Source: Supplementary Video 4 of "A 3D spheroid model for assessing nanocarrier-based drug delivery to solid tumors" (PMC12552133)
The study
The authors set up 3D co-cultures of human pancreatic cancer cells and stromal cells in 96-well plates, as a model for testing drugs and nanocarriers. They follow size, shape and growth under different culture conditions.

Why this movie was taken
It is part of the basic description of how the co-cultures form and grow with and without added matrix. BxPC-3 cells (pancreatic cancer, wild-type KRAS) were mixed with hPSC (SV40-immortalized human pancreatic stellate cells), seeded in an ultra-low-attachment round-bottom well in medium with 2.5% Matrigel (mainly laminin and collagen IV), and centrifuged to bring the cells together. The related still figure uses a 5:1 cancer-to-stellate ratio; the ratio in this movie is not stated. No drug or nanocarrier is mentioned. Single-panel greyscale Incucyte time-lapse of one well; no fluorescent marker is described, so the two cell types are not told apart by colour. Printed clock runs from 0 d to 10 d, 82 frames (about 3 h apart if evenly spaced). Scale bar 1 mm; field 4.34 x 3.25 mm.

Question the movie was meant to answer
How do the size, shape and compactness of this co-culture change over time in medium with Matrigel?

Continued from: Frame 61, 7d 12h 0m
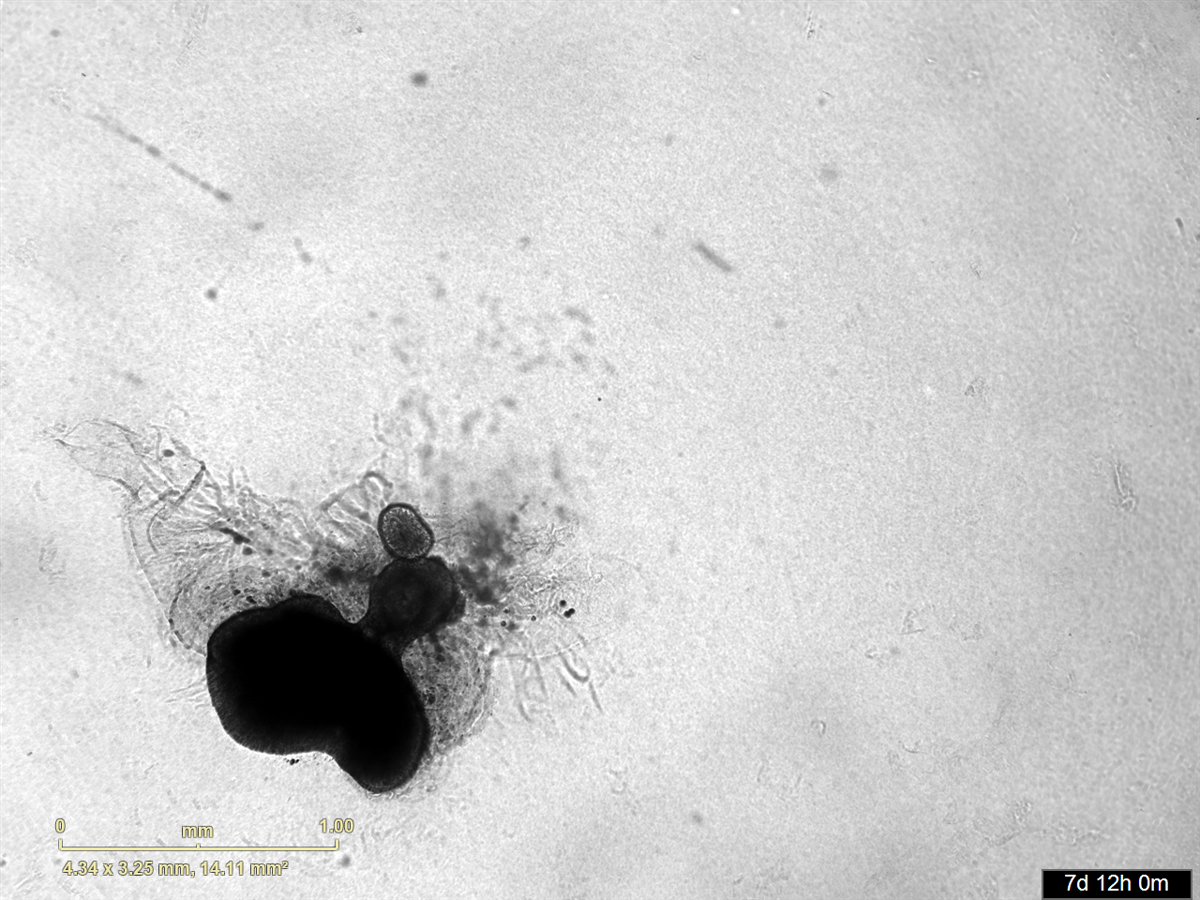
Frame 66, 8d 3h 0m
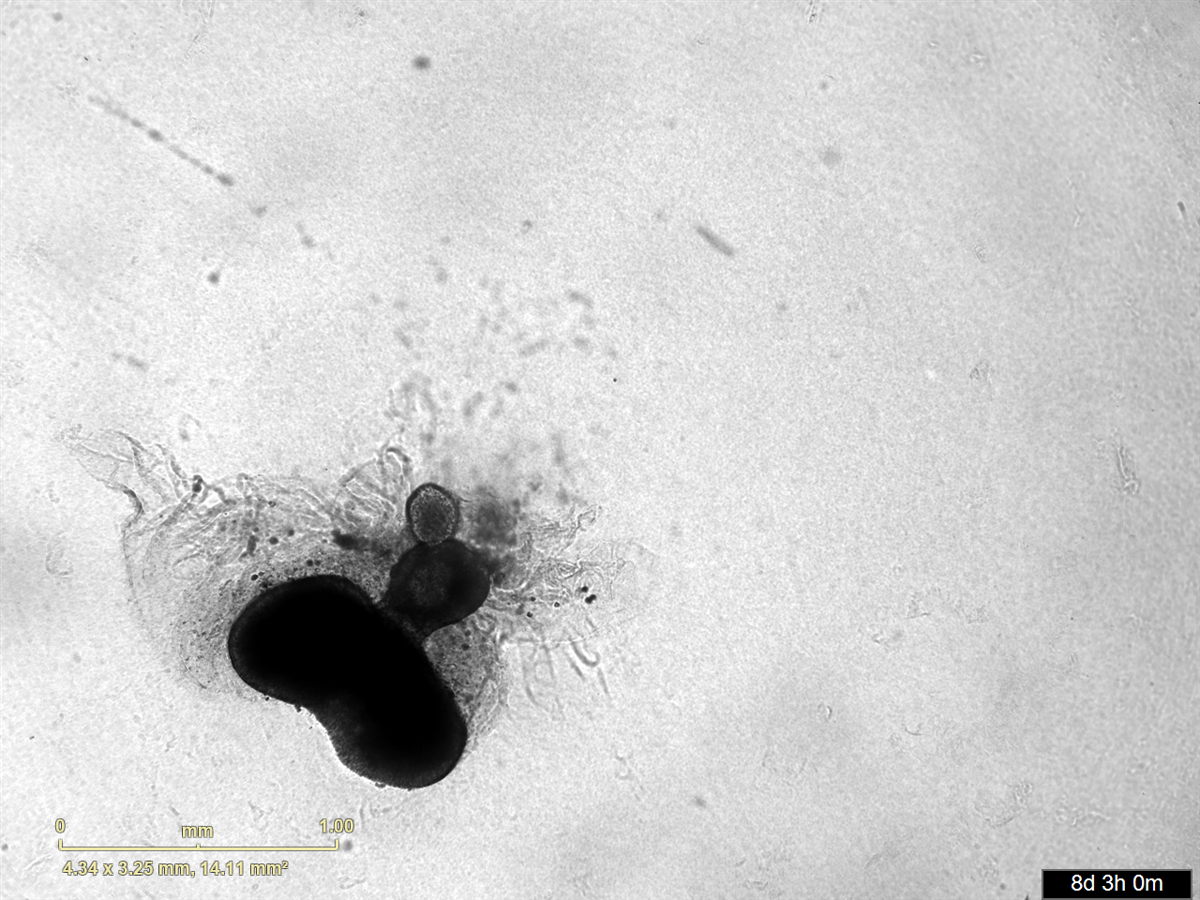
The aggregate is being reshaped into a longer, more even bean while its matrix network shifts as a unit. Up to 7d 21h the lower lobe swells and the upper lobe narrows. The body then swings toward the translucent lobe, ending about 1 mm long with a broad, shallow notch. Turning or tissue flow between the lobes could do this, and proliferation may add to it, but the outline alone cannot separate them.

Corrected for drift, the translucent lobe, microspheroid and right-hand debris all move right by roughly 0.06–0.09 mm, as the far left pleat end also moves in. The left anchorage therefore probably released further, letting tension from the right win. Curved folds beside the left flank fade as the body withdraws, consistent with slackening matrix.

The translucent lobe is itself enlarging, from about 0.35 to 0.38 mm across, and its bumpy outer edge becomes one smooth contour. Cadherin adhesion and cortical tension are probably absorbing small clusters, and proliferation may add to the gain. The microspheroid still touches it without merging; its persistent rim and pale, granular centre keep a lumen possible but unproven.

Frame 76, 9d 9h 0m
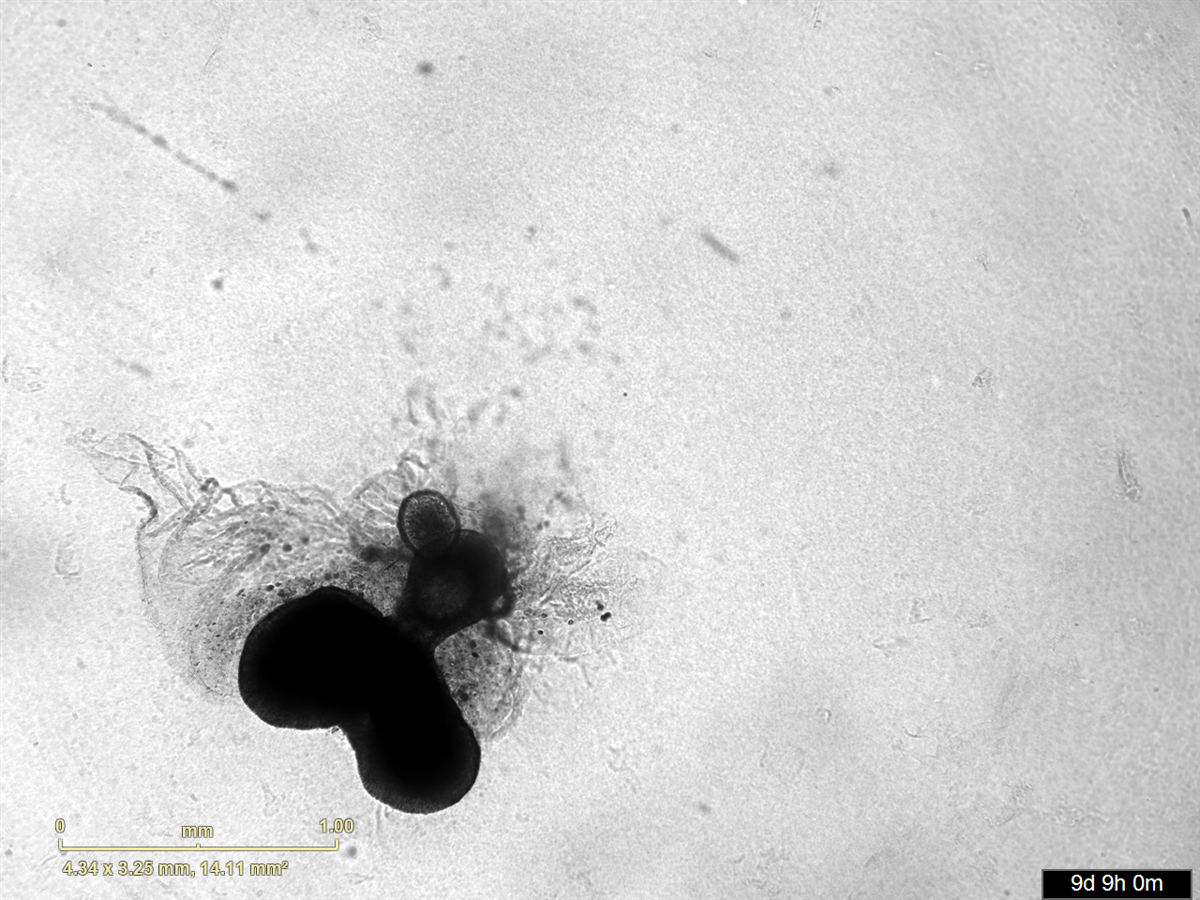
The aggregate is still rocking between its tethers, and its two lobes separate more clearly instead of merging. Corrected for drift, the body rises about 0.07 mm by 8d 12h and the lower tip swings up and right by 8d 18h. The tip then drops about 0.15 mm, mostly by 9d 3h. The notch is now sharper at nearly unchanged length, so the even bean was largely an orientation, and growth of the main body is not evident. Active traction or elastic release in the matrix could drive this.

The third lobe, in contrast, widens from about 0.38 to 0.43 mm, which probably reflects growth with some gathered or overlapping clusters. It is drawn out from the body by a broad neck, which stretches without parting, as expected of cohesive tissue. Small rounded loops reappear at its outer edge from about 9d 0h, so the absorption I inferred was at least partly overlap.

The microspheroid elongates, then rounds to about 0.21 mm and overlaps this lobe, keeping its own contour. Modest growth is plausible. Its clear rim around a granular core fits a cyst with shed cells, but focus could mimic that.

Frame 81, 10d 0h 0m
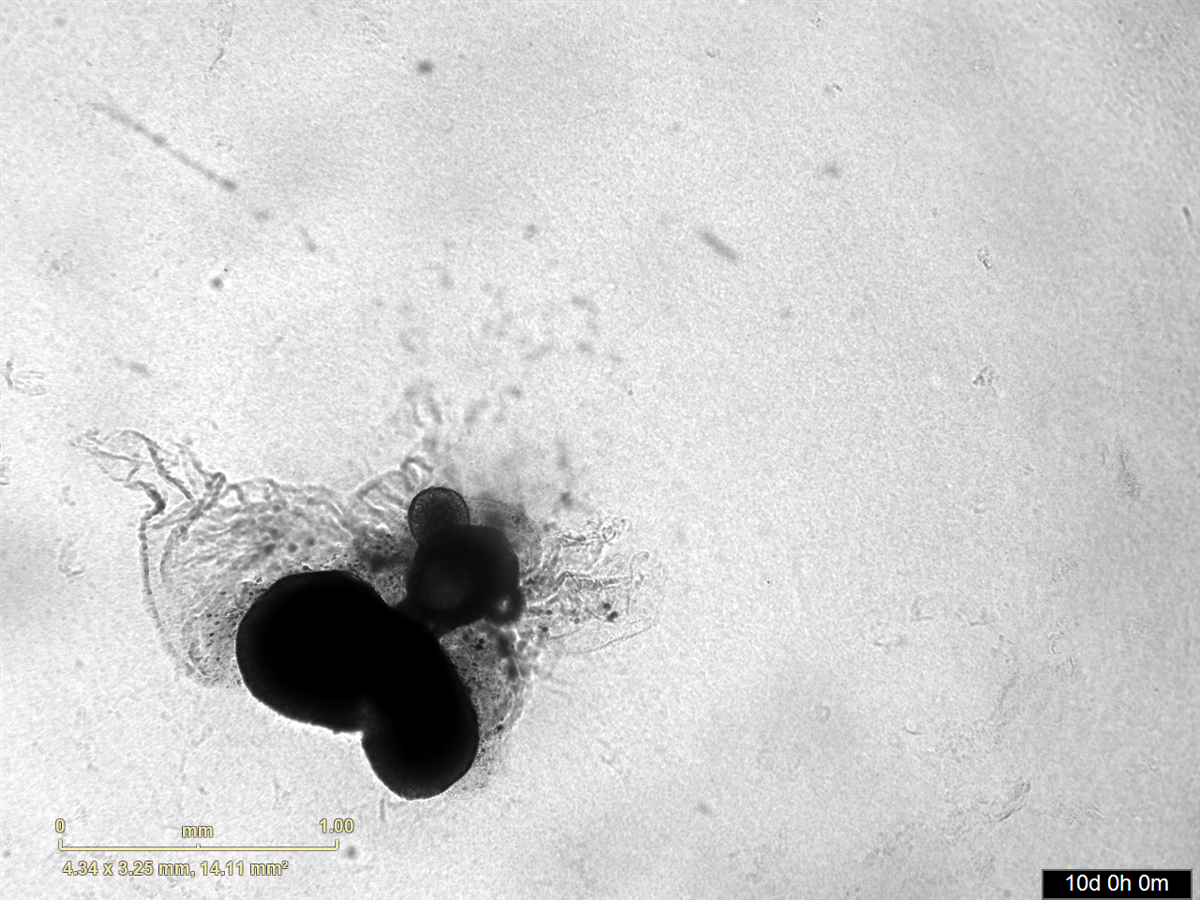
The aggregate ends the movie as a cohesive but still lobed microtissue. Corrected for small image drift, its dense body rises about 0.05 mm. The upper lobe broadens against the lower one, and the notch first softens and then, from about 9d 21h, sharpens into a narrow cleft. Turning, or one lobe folding over the other, could do this without growth; length stays near 1 mm.

The body nears the translucent lobe, shortening their exposed neck, while lobe and microspheroid shift slightly right and overlap more. Neither has clearly fused. The microspheroid's clear rim fades as focus changes, weakening the cyst reading I offered. The left matrix folds remain, so tethering probably persists.

Over ten days, cells compacted within a day from a loose 1.1 mm patch to about 0.5 by 0.65 mm, then became larger in outline and more opaque. This supports net growth, probably by proliferation, although thickness and cell number are unseen. Matrix tethering and incomplete lobe merging probably prevented a sphere.

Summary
Pancreatic cancer and stellate cells, denied a surface, built a tissue by holding one another and pulling on dilute matrix. The centrifuged patch, about 1.1 mm wide at 0d, lost half its projected area by 3h and neared a plateau of roughly 0.5 by 0.65 mm at 12–15h. Actomyosin tension acting through integrins and cadherins is the likely engine, though neither was imaged. Pleats converged on the aggregate as it was hauled across the well, suggesting traction on a connected Matrigel sheet.

From about 1d to 3d 15h its margins smoothed, its outline enlarged and its body became nearly opaque. A notch then divided it into two lobes as the matrix beside it shifted. From about 3d 18h it rocked between tethers, probably through uneven traction and elastic recoil, so some apparent merging or growth was only turning. A paler third lobe, first uncovered at 4d 6h–9h, took in a small cluster by 6d 21h and widened from about 0.35 mm at 7d 12h to just over 0.4 mm. By 10d the body was a cleft bean about 1 mm long, with the third lobe and a microspheroid at its side.

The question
The co-culture compacts quickly, enlarges slowly and never becomes a single sphere. The movie answers size and shape clearly in projection, but compactness only partly. Compaction shows between 0d 0h and 0d 12h; enlargement appears by 2d 9h and is plain at 4d 21h and 10d. Projected area of the main body falls from about 0.97 to roughly 0.25 mm², then rises to between 0.4 and 0.5 mm², the third lobe not counted. The lobes persist at 4d 21h, 6d 21h and 10d. Smooth margins and opacity suggest dense tissue, but thickness, cell number and viability are unseen.

The companion movies make Matrigel a likely cause. Without it, the same pair starts as a similar patch, compacts more slowly, over about a day, into one smooth ball about 0.35 mm wide, draws no pleats, and ends near 0.3 mm amid much debris. With it, PANC-1 and stellate cells grow into a knobbly but nearly round mass about 1 mm wide. So matrix goes with growth in both pairs, while the deep lobing appears only here. Each is one well; replicates and single-cell-type wells are needed.

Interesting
First, the aggregate seesaws while pleats and neighbours move with it. It reaches its lowest points near 4d 9h, 5d 9h, 6d 6h, 7d 18h and 9d 3h, about a day apart at first and nearer a day and a half later. The motion is certain; matrix traction is likely, but handling may contribute. Beads in the Matrigel would map strain; blebbistatin and laser-cut pleats would separate active pull from stored tension.

Second, the lobes stay in contact for days without rounding together. They could be separated by matrix, held by tethers or stiffened by stellate cells; in other work, matrix-rich mesenchymal spheroids fuse more slowly than epithelial ones [PMC7387529]. The persistence is clear, the cause a guess. Labelling each cell type, staining laminin and E-cadherin, and freeing the aggregate from matrix would discriminate.

Third, the microspheroid widens from about 0.11 mm at 3d 15h to 0.21 mm at 9d 9h. If spherical, that is roughly six- to sevenfold in volume, a doubling time near two days. Growth is fairly likely, although focus and unseen recruitment add error; a lumen is only possible. EdU labelling and confocal stacks with apical markers would test both.

